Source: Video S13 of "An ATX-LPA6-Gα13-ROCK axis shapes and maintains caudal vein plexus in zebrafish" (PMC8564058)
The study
The authors use mutants, inhibitors and injections in living zebrafish embryos to test what the LPA-producing enzyme autotaxin (ATX) and the receptor LPA6 do in the caudal vein plexus (CVP), a network of interconnected veins in the tail.

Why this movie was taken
It is the vehicle control for injection of OMPT, a stable LPA6 agonist. A wild-type embryo at 36 hpf, embedded in agarose, received about 1 nl of 0.1% BSA/PBS with 0.2% Evans blue near the heart. Grey is presumably fli1:EGFP, marking endothelial cells; red is presumably Evans blue fluorescence, showing where the injected solution has arrived. Single panel, confocal, apparently a lateral view of the tail. The paper lists the vessels from dorsal to ventral as intersegmental vessels, caudal aorta and CVP; dark gaps within the CVP are vessel-free columns. Stated timing: every 20 s for 5 min (methods say 5 or 20 s). No clock or scale bar.

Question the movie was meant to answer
After injection, where and when does the dye appear, and does the shape or size of the vessels and gaps change or stay the same?

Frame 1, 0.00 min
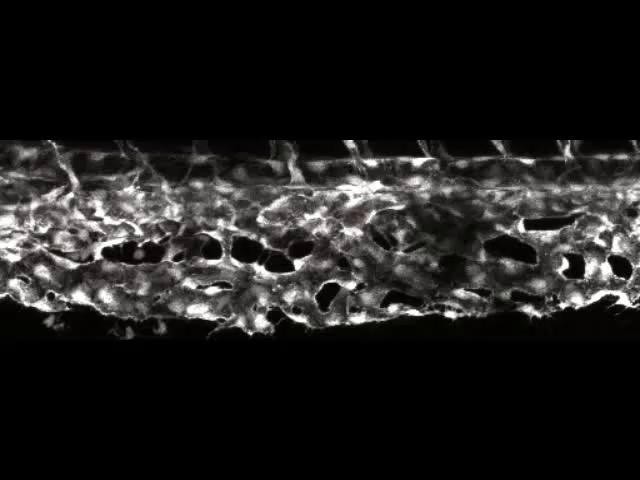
The tail of this 36 hpf embryo carries a simple circuit. The caudal aorta brings blood from the heart, and the caudal vein plexus (CVP) below it returns the blood through many interconnected channels. In earlier stages, known from other work, endothelial cells sprout ventrally from the caudal vein and fuse into this network, leaving vessel-free columns where tissue stays unvascularised.

Here the endothelial cells, presumably marked by fli1:EGFP, already form a continuous plexus. Intersegmental vessels rise from the straight caudal aorta, and bright endothelial borders enclose vessel-free columns of varied size. Short, spiky processes on the ventral margin suggest that some cells are still protrusive. A dim, round cell within one column may be a blood-lineage cell or macrophage, which can also express fli1 reporters.

Autotaxin makes LPA, and LPA6 is thought to act on the endothelial cytoskeleton through G12/13–Rho. The companion movie tests whether an agonist alters vessel shape; this one asks what injection volume, albumin and dye do alone. No Evans blue signal is evident in the lumens, so the injected solution has not detectably reached the tail, and these vessel and column outlines serve as the baseline.

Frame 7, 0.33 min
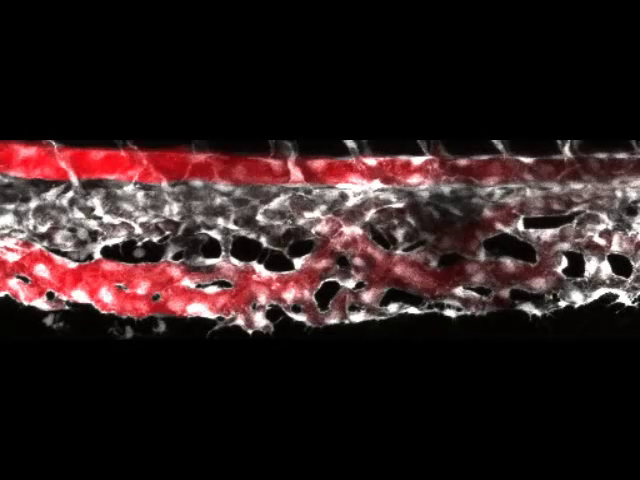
Blood vessels in the tail now carry the injected solution: Evans blue fills the caudal aorta and ventral CVP channels by the first image after baseline, then stays unchanged through 0.33 min. These near-identical images may be one acquisition held on screen, so arrival speed cannot be read.

Evans blue binds albumin, which should keep most of it in the plasma. Accordingly, it marks connected lumens while the main vessel-free columns remain unstained, with no obvious leak. The dorsal plexus is only faintly marked, so its channels are probably less perfused or not yet fully open.

Dye in both the aorta and the ventral vein is strongest at one end, probably toward the trunk, and fades along the tail. Simple flow out through the aorta and back should not favour that end of the vein, so injection near the heart may have pushed some dye backwards into the vein; larger or deeper lumens there could also explain it. The main column outlines match baseline, giving no sign of rapid endothelial contraction or swelling with vehicle.

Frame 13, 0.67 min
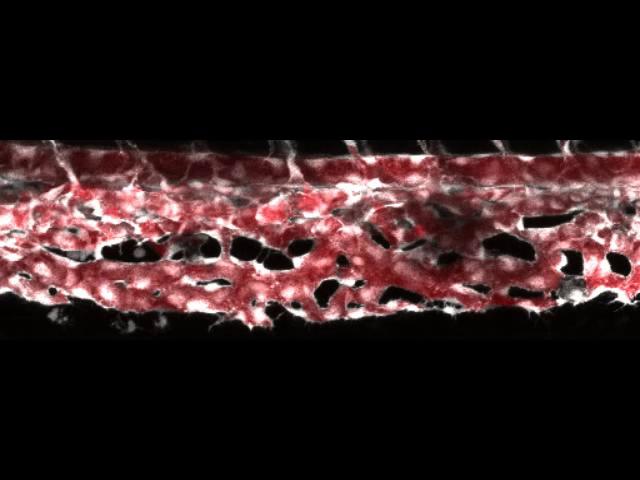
Blood flow has mixed the first concentrated slug of injected solution through the plexus. In one step just after 0.33 min, Evans blue drops sharply in the aorta and in the trunk end of the ventral vein, while the dorsal CVP and the tail-end channels fill. The pattern then holds to 0.67 min, probably a single acquisition. The aorta is now dimmest toward the trunk, as expected if less concentrated blood is following the bolus tailward.

The dorsal channels now carry some of the strongest dye, so they are open and connected. This corrects my suggestion that they might not be fully open: they fill later, probably because narrow, winding side paths carry slower flow. One small ventral patch near the tail end stays unstained, perhaps an unperfused segment.

The vessel-free columns stay largely dye-free, with no obvious leak. The ventral vein, however, becomes roughly 5–10% shallower along most of the tail as its ventral margin moves dorsally. It may be holding less blood after the injection, but a small change in the tail's posture is also possible, so vehicle is not entirely without effect on vessel shape.

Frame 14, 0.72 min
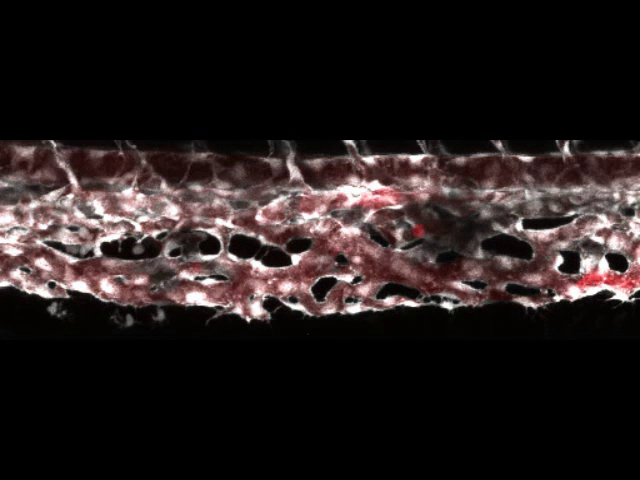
The circulation is now washing out the first dye while the venous plexus flattens. In one step, Evans blue falls throughout the caudal aorta, now almost evenly dim along its length, and in most CVP channels, consistent with the bolus having passed and mixed into the wider blood volume. Dye stays bright in a short dorsal segment, a small round spot nearby and a ventral channel near the tail end, so photobleaching alone does not explain the fall. The segments are probably slow-flow pockets; the spot could be a trapped lumen or a cell that has taken up dye.

The plexus is now about 9% shallower than at baseline along the whole visible tail. The ventral vein has lost most, about 15%, while the aorta above it has deepened by about 10%. Opposite changes in artery and vein suggest a redistribution of blood, perhaps less venous filling while the aorta is distended; vasoconstriction of the vein or a small tilt of the tail is also possible. The main columns stay open and dye-free.

The tail-end patch I called perhaps unperfused now lies beside or within strong dye, so it was more likely only slow to fill. Dye-poor patches in the trunkward ventral vein may be packed blood cells or incoming dye-poor blood.

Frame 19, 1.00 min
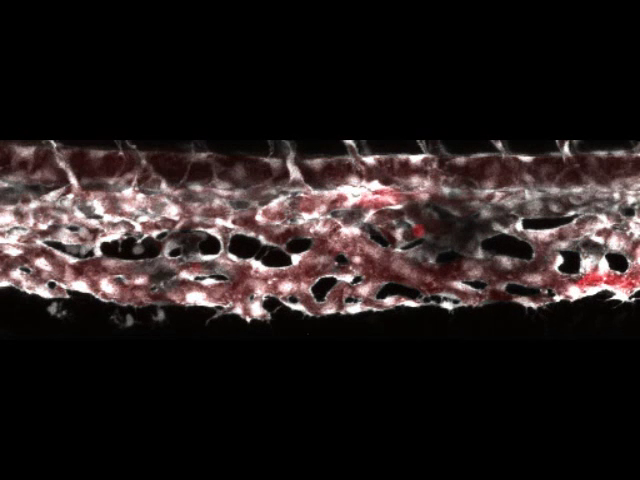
The tail vessels show no visible change from 0.72 to 1.00 min. Evans blue keeps the same dim level in the caudal aorta and the same bright residues in the dorsal segment, round spot and tail-end channel, while every column outline and fine endothelial strand stays fixed. Blood moving through an open plexus would be expected to shift at least some of this pattern, so this is most likely one acquisition held on screen, not a real pause in flow.

The pattern has now changed about every 20 s, matching the stated sampling interval. At this age the heart beats roughly two to three times per second, so dozens of beats probably separate successive images. The earlier filling and washout are therefore known only as before-and-after states. The unchanged residues do not strengthen the slow-flow explanation, and the unchanged outlines cannot show whether the flattening of the plexus lasted or was already reversing.

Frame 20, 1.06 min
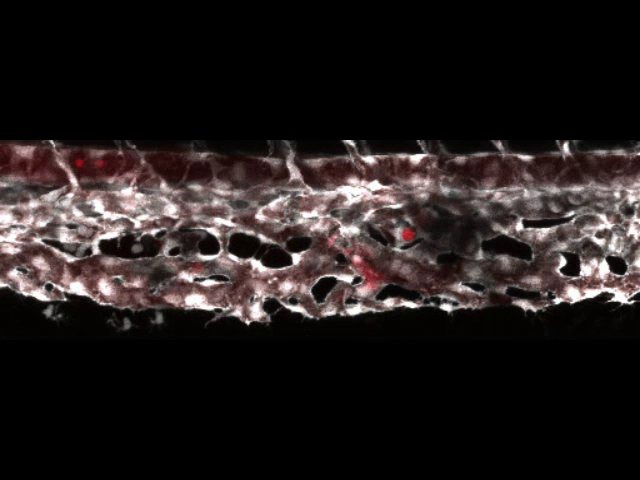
The circulation is clearing the tail-end pockets, and the flattened plexus is starting to refill. Evans blue drops sharply in the dorsal segment and the ventral tail-end channel, so these were perfused channels that emptied within one sampling step, not dead ends. A strong patch now lies in the mid-tail ventral vein, nearer the trunk. It could be dye returning toward the heart, as venous flow should, but its path between images is unseen.

The caudal aorta is again slightly dye-richer at its trunk end, suggesting recirculation or continued release from the injection site. Two compact spots there may be dye aggregates, labelled cells, or one particle caught twice during scanning. The round plexus spot persists but sits slightly trunkward relative to the columns, so a trapped lumen is now less likely than a mobile cell or droplet.

The plexus regains about a third of its lost depth, while the aorta stays deepened. The narrow dorsal slit loses about 30% of its height. Vasoconstriction should narrow the dye-filled channels rather than this gap between them, so the slit more likely closes because neighbouring vessels or tissue press in, or because the focal plane shifts.

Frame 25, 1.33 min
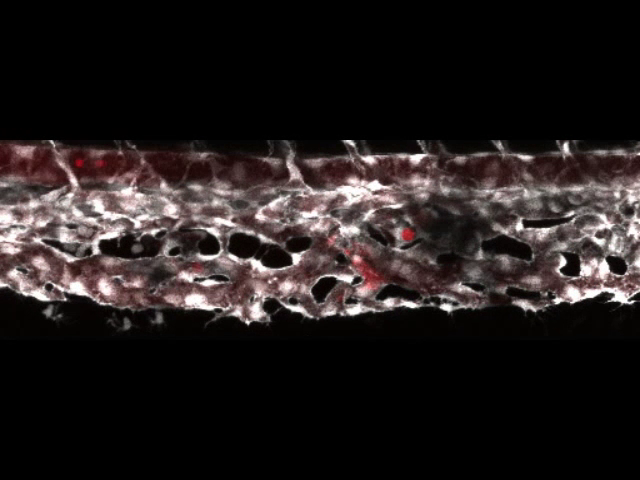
The tail circulation shows no resolvable change from 1.06 to 1.33 min. Evans blue keeps the same patchy distribution in the mid-tail ventral vein and the same trunk-end enrichment in the caudal aorta, while the round plexus spot and the two compact aortic spots stay in place. Particles adrift in an aorta driven by a beating heart should not hold position this long, so this is again most likely one acquisition held on screen. The stillness therefore cannot show whether the aortic spots are attached cells or passing particles, or which way the ventral dye is travelling.

The endothelial borders and vessel-free columns also match, including the dorsal slit that had looked thinner in the last step. That slit has neither narrowed further nor recovered, but within a repeated image this says nothing about real closure. The same limit applies to the plexus depth: its flattening and partial recovery rest only on the earlier changes between acquisitions.

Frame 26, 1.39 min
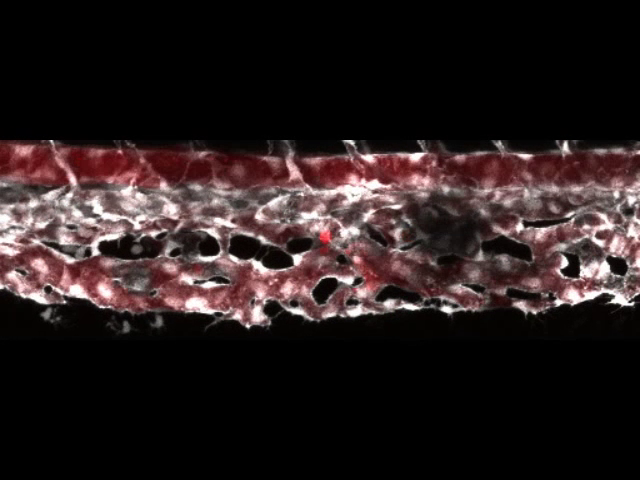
The circulation is delivering a second rise of Evans blue. The whole caudal aorta and much of the ventral CVP become dye-richer in one step, while the dorsal plexus gains little and the mid-tail ventral patch largely disperses. That unevenness argues against a simple gain change. Recirculation or continued release from the injection site could supply the dye, supporting the trunk-end enrichment seen earlier.

The two aortic spots are gone, so they were probably passing particles. The round plexus spot has also vanished, leaving a dim, rounded pocket, and a similar bright spot with a fainter fragment lies trunkward. If it is the same object, it moved too far for a crawling cell in about 20 s, so venous flow probably carried a briefly lodged droplet or loose cell; a different particle is equally possible. A pale, rounded body now displaces dye in the trunkward ventral vein where dye had run freely, perhaps a lodged cell or clump of blood cells.

The plexus has regained about half its lost depth while the aorta stays deepened. The dorsal slit is down to about half its baseline height and nearby tail-end columns are also smaller, whereas the large trunkward columns hold. Channels swelling around the tail-end gaps or a focus shift could do this.

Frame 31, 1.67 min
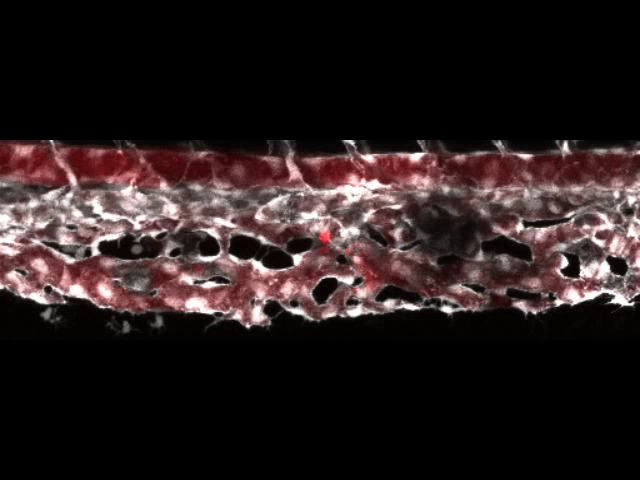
The tail circulation shows no resolvable change from 1.39 to 1.67 min. Evans blue keeps the same raised level in the caudal aorta and ventral CVP, and the bright plexus spot with its fainter fragment stays beside the same column. Even the pale, rounded shapes within the dye-filled lumens, perhaps blood cells, hold position, which they should not do in flowing blood. As in the earlier holds, this is most likely one acquisition kept on screen.

The stillness therefore cannot show whether the spot has lodged or was caught in passing, nor whether the second dye rise has peaked. The narrow dorsal slit and the partly filled trunkward column are also unchanged, but this adds no new evidence about endothelial contraction. The next acquisition will be the real test of whether the slit's thinning continues under vehicle or was only a small shift in tissue or focus.

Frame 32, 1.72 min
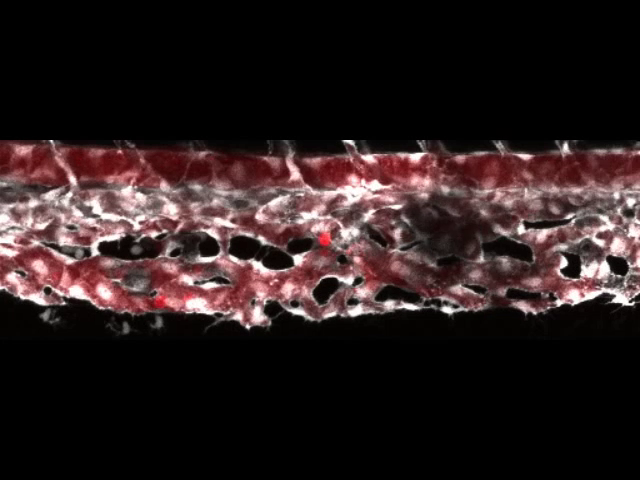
Dye-rich blood is now passing from the artery into the veins. Evans blue stays near its raised level in the caudal aorta along the trunk end, while it rises clearly, by about a quarter to two fifths, in the ventral vein of the trunkward and central tail and gains modestly in the dorsal plexus. The second rise has therefore levelled off on the arterial side but is still filling the venous side, as expected when the vein receives blood after the aorta.

The bright plexus spot keeps its place beside the same column through this new acquisition, though its fainter fragment dims. It has therefore probably lodged or been taken up by a cell, perhaps a scavenger endothelial cell or macrophage. Two new bright patches in the trunkward ventral vein are more likely passing dye-rich particles or plasma, since they appeared within one step. The dye-poor body nearby has not moved.

The dorsal slit opens very slightly, so its closure is not steadily progressive. In the trunkward column, one of the pale bodies now looks round, probably a cell changing shape, while the round cell in the neighbouring column barely moves. The aorta stays deepened and the plexus slightly shallow.

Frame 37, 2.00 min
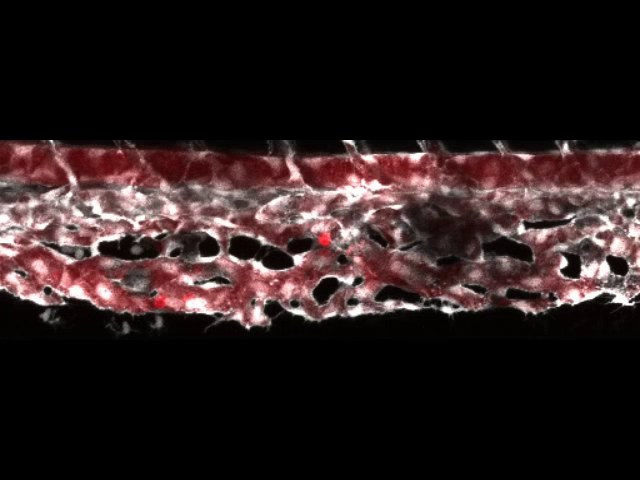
The tail vessels show no resolvable change from 1.72 to 2.00 min. Evans blue keeps the same distribution in the caudal aorta and CVP, and even the pale, rounded bodies inside dye-filled lumens, probably blood cells, stay put. As in the earlier holds, this is most likely one acquisition kept on screen, so it cannot show whether the two trunkward ventral patches have lodged or whether dye has levelled off.

The held image does offer one caution about perfusion. A hazy patch of dorsal plexus in the mid-tail is dim in both Evans blue and the endothelial signal, so an overlying pigment cell may be shading it; poor filling alone would not dim the endothelium.

The dorsal slit and the other vessel-free columns match the previous image, including the rounded bodies within the trunkward columns. The hold cannot show whether the plexus is still regaining depth or whether the slit is still closing.

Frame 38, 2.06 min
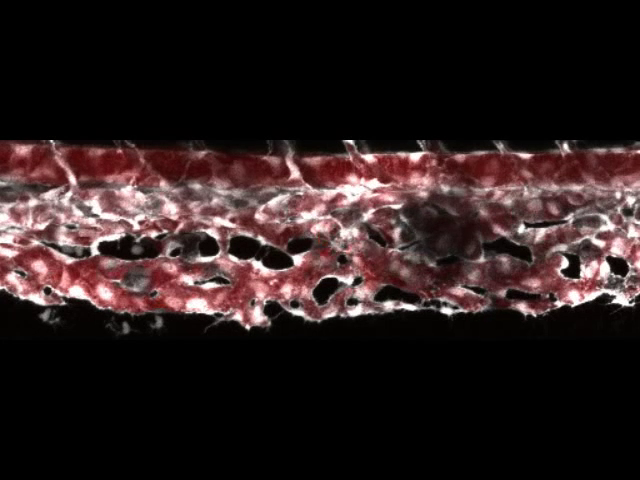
Blood flow is evening out the dye and clearing its brightest particles. The plexus spot that held its place through the last two acquisitions is gone, leaving only a faint trace where it sat, and both patches in the trunkward ventral vein have vanished too. The plexus spot was therefore probably a droplet or loose cell that lodged for about 20 s, then washed on, dispersed or left the focal plane. This corrects my suggestion that a scavenger cell had taken it up, since stable uptake should have kept it there.

Evans blue now rises mainly in the dorsal plexus and tail-end channels, the last parts to catch up, while the trunkward ventral vein holds and the caudal aorta falls slightly, as expected if dye is approaching a uniform plasma concentration. Some dye also shows within the shaded mid-tail patch, supporting a perfused plexus under an overlying pigment cell.

The plexus is now within about 3% of its baseline depth, so the early flattening was transient. The tail-end gaps behave differently: the dorsal slit falls to about 40% of its baseline height, and the column below it also shrinks. They stay dye-free, so there is no visible leak, but their closure under vehicle is now clear.

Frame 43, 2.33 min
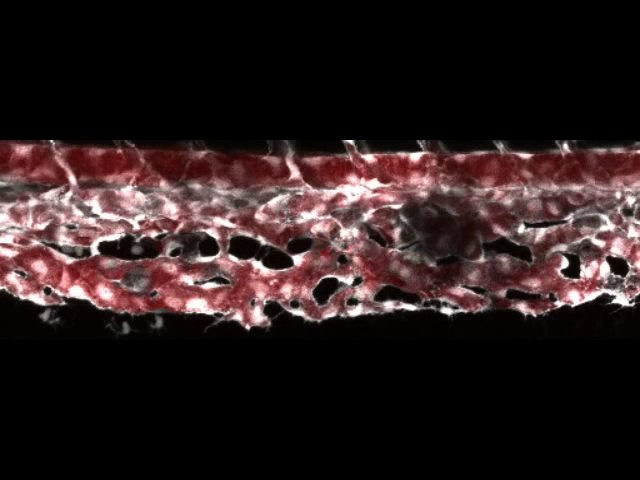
The tail vessels show no resolvable change from 2.06 to 2.33 min. Evans blue keeps the same distribution in the caudal aorta and CVP, and the pale bodies within the dye-filled lumens stay in place, so this is most likely another acquisition held on screen. It cannot show whether the dye has reached a uniform plasma level, or whether the lost plexus spot will reappear downstream.

Those pale bodies deserve a second reading. In the tail-end dorsal channels they are smooth ovals, lighter than the dye around them. They could be blood cells displacing plasma, as I suggested, or the thick, nucleus-containing parts of endothelial cells lining the wall, which a cytoplasmic fli1 reporter would also mark. Blood cells should be rearranged in the next acquisition, whereas endothelial cell bodies should stay.

The narrowed dorsal slit and the other columns remain open and dye-free, but a repeated image cannot show whether the slit is still closing.

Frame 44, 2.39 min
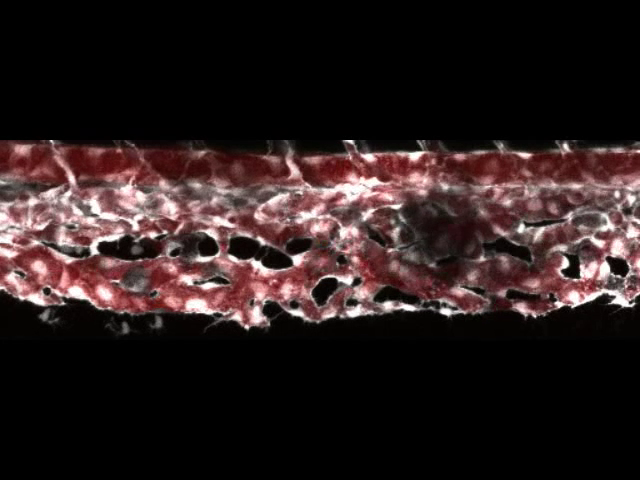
The tail circulation is near a mixed state, with Evans blue changing only locally in this new acquisition. A few dye-rich specks appear in the mid-tail caudal aorta, while the aorta and trunkward ventral vein as a whole lose a little dye. The specks are probably passing aggregates or uneven plasma. The last faint trace of the washed-out plexus spot has gone, but a new faint spot appears in the narrow endothelial bridge between two central columns.

The pale ovals in the tail-end dorsal channels keep their places and shapes although about 20 s of flow should have passed. They are therefore more likely nucleus-containing endothelial cell bodies on the vessel wall than circulating blood cells; lodged blood progenitors remain possible. This corrects my earlier reading, and means their stillness was weak evidence for held images.

The walled pocket beside the dorsal slit stays dye-poor, so it may be an unperfused segment or tissue outside the lumen. The slit remains at about 40% of its baseline height while the dorsal plexus around it is a few per cent deeper than at the start, so refilled channels may be pressing the gap closed.

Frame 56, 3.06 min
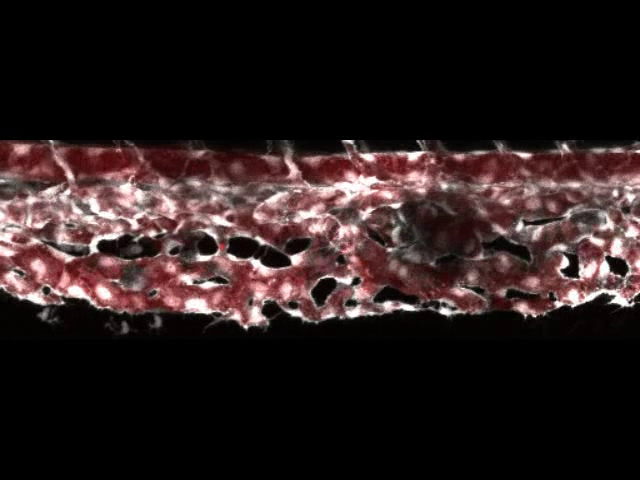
Plasma dye has almost levelled off, and some Evans blue is now collecting at fixed points. Two new acquisitions fall in this interval, and the caudal aorta and ventral CVP stay broadly and evenly filled through both. One compact spot, faint at 2.39 min in the narrow endothelial bridge between two vessel-free columns, brightens in the first and holds its place in the second.

A passing particle should have washed on. The spot is more likely a lodged aggregate still gaining dye, or the start of uptake by an endothelial cell or macrophage. Caudal vein endothelium is known to scavenge circulating particles (PMC9665412), but the earlier plexus spot also lodged before vanishing, so persistence must be longer to decide.

The dye-poor, rounded body in the trunkward ventral vein loses its crisp outline, perhaps a cell shifting or leaving focus. The plexus is back within about 2% of its baseline depth and the aorta has relaxed most of the way, so the early shift of shape between artery and vein has largely reversed. The dorsal slit stays at its narrowest and the columns stay dye-free, with no obvious leak.

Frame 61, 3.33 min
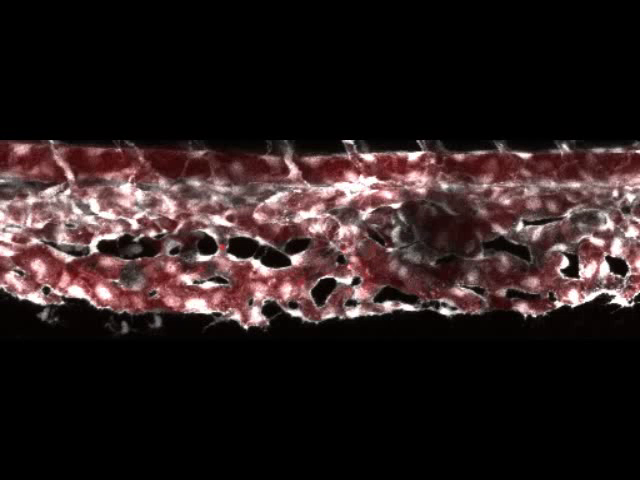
The tail circulation shows no resolvable change from 3.06 to 3.33 min. Evans blue keeps its even spread through the caudal aorta and the same distribution in the ventral CVP, and no endothelial landmark moves, so this is most likely one acquisition held on screen. Slight differences in texture around the shaded patch in the last image come without any tissue displacement and fit image compression better than a fresh view of the plasma.

The compact spot in the bridge between two columns therefore gains no further observed time. Its retention so far rests on three acquisitions, spanning about 40 s from 2.39 to 3.06 min. That is already longer than the earlier plexus spot stayed put, which favours firm lodging or uptake by a cell, but does not separate them.

The pale ovals beside the shaded patch cannot be sorted into moving blood cells and fixed endothelial bodies from a held image. The columns stay open and dye-free, and the dorsal slit stays narrow, but neither observation extends the evidence on vessel shape or leak.

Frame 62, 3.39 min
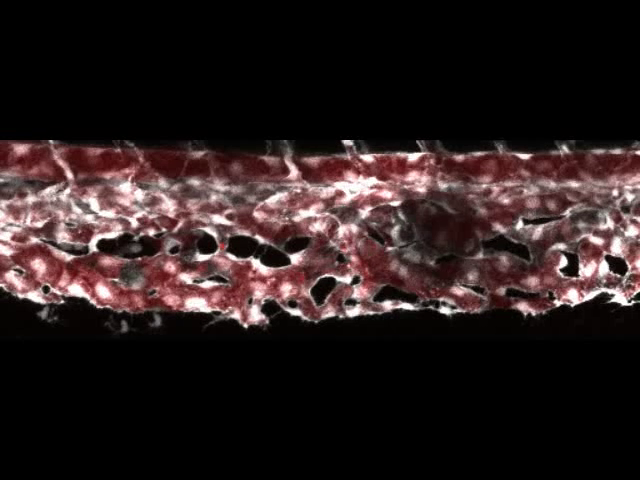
The tail circulation is close to steady in this new acquisition, and its endothelial framework barely changes. Evans blue stays broadly even in the caudal aorta, though slightly lower, and keeps nearly the same distribution in the ventral CVP, as expected once plasma dye has mixed. The columns move together very slightly, probably tissue drift.

The compact dye spot stays in the bridge between its two columns and moves with them, without growing. It has now been retained for about a minute across four acquisitions. It is therefore held by the tissue, but lodging and cellular uptake still cannot be separated.

The narrow dorsal slit reopens slightly, to about half its baseline height, and the neighbouring tail-end column gains a little area. Its closure is therefore partly reversible, which fits changing pressure or volume in the channels around it, or a small shift in focus, better than fixed remodelling. The aorta has returned close to its baseline depth. The columns stay open and dye-free, so vehicle still causes no obvious leak.

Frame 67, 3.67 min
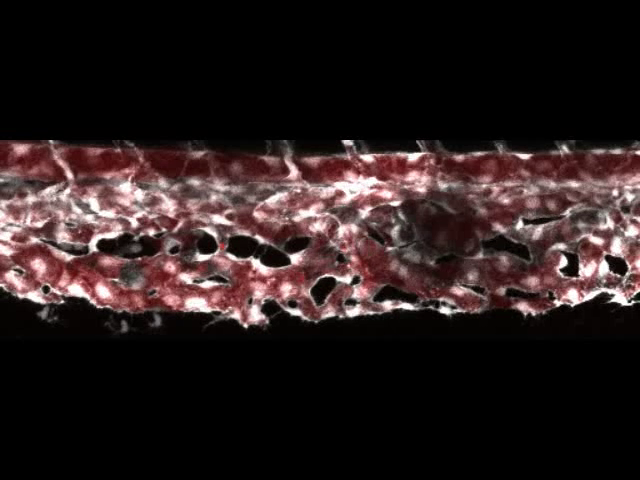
The tail vessels show no resolvable change from 3.39 to 3.67 min. Evans blue keeps the same distribution in the caudal aorta and CVP, and even the fine specks in the ventral channels stay put. Drifting plasma specks should rearrange, so this is most likely one acquisition held on screen. The hold adds no real retention time for the compact spot in the bridge, and no new evidence on the columns or the dorsal slit.

The held image does raise one point about perfusion. The bases of the intersegmental vessels carry only about a fifth of the Evans blue seen in parts of the CVP with similar endothelial brightness, although the aorta they rise from is filled. Their lumens may still be narrow or poorly perfused at this age, but such thin tubes also hold little plasma for the dye to fill.

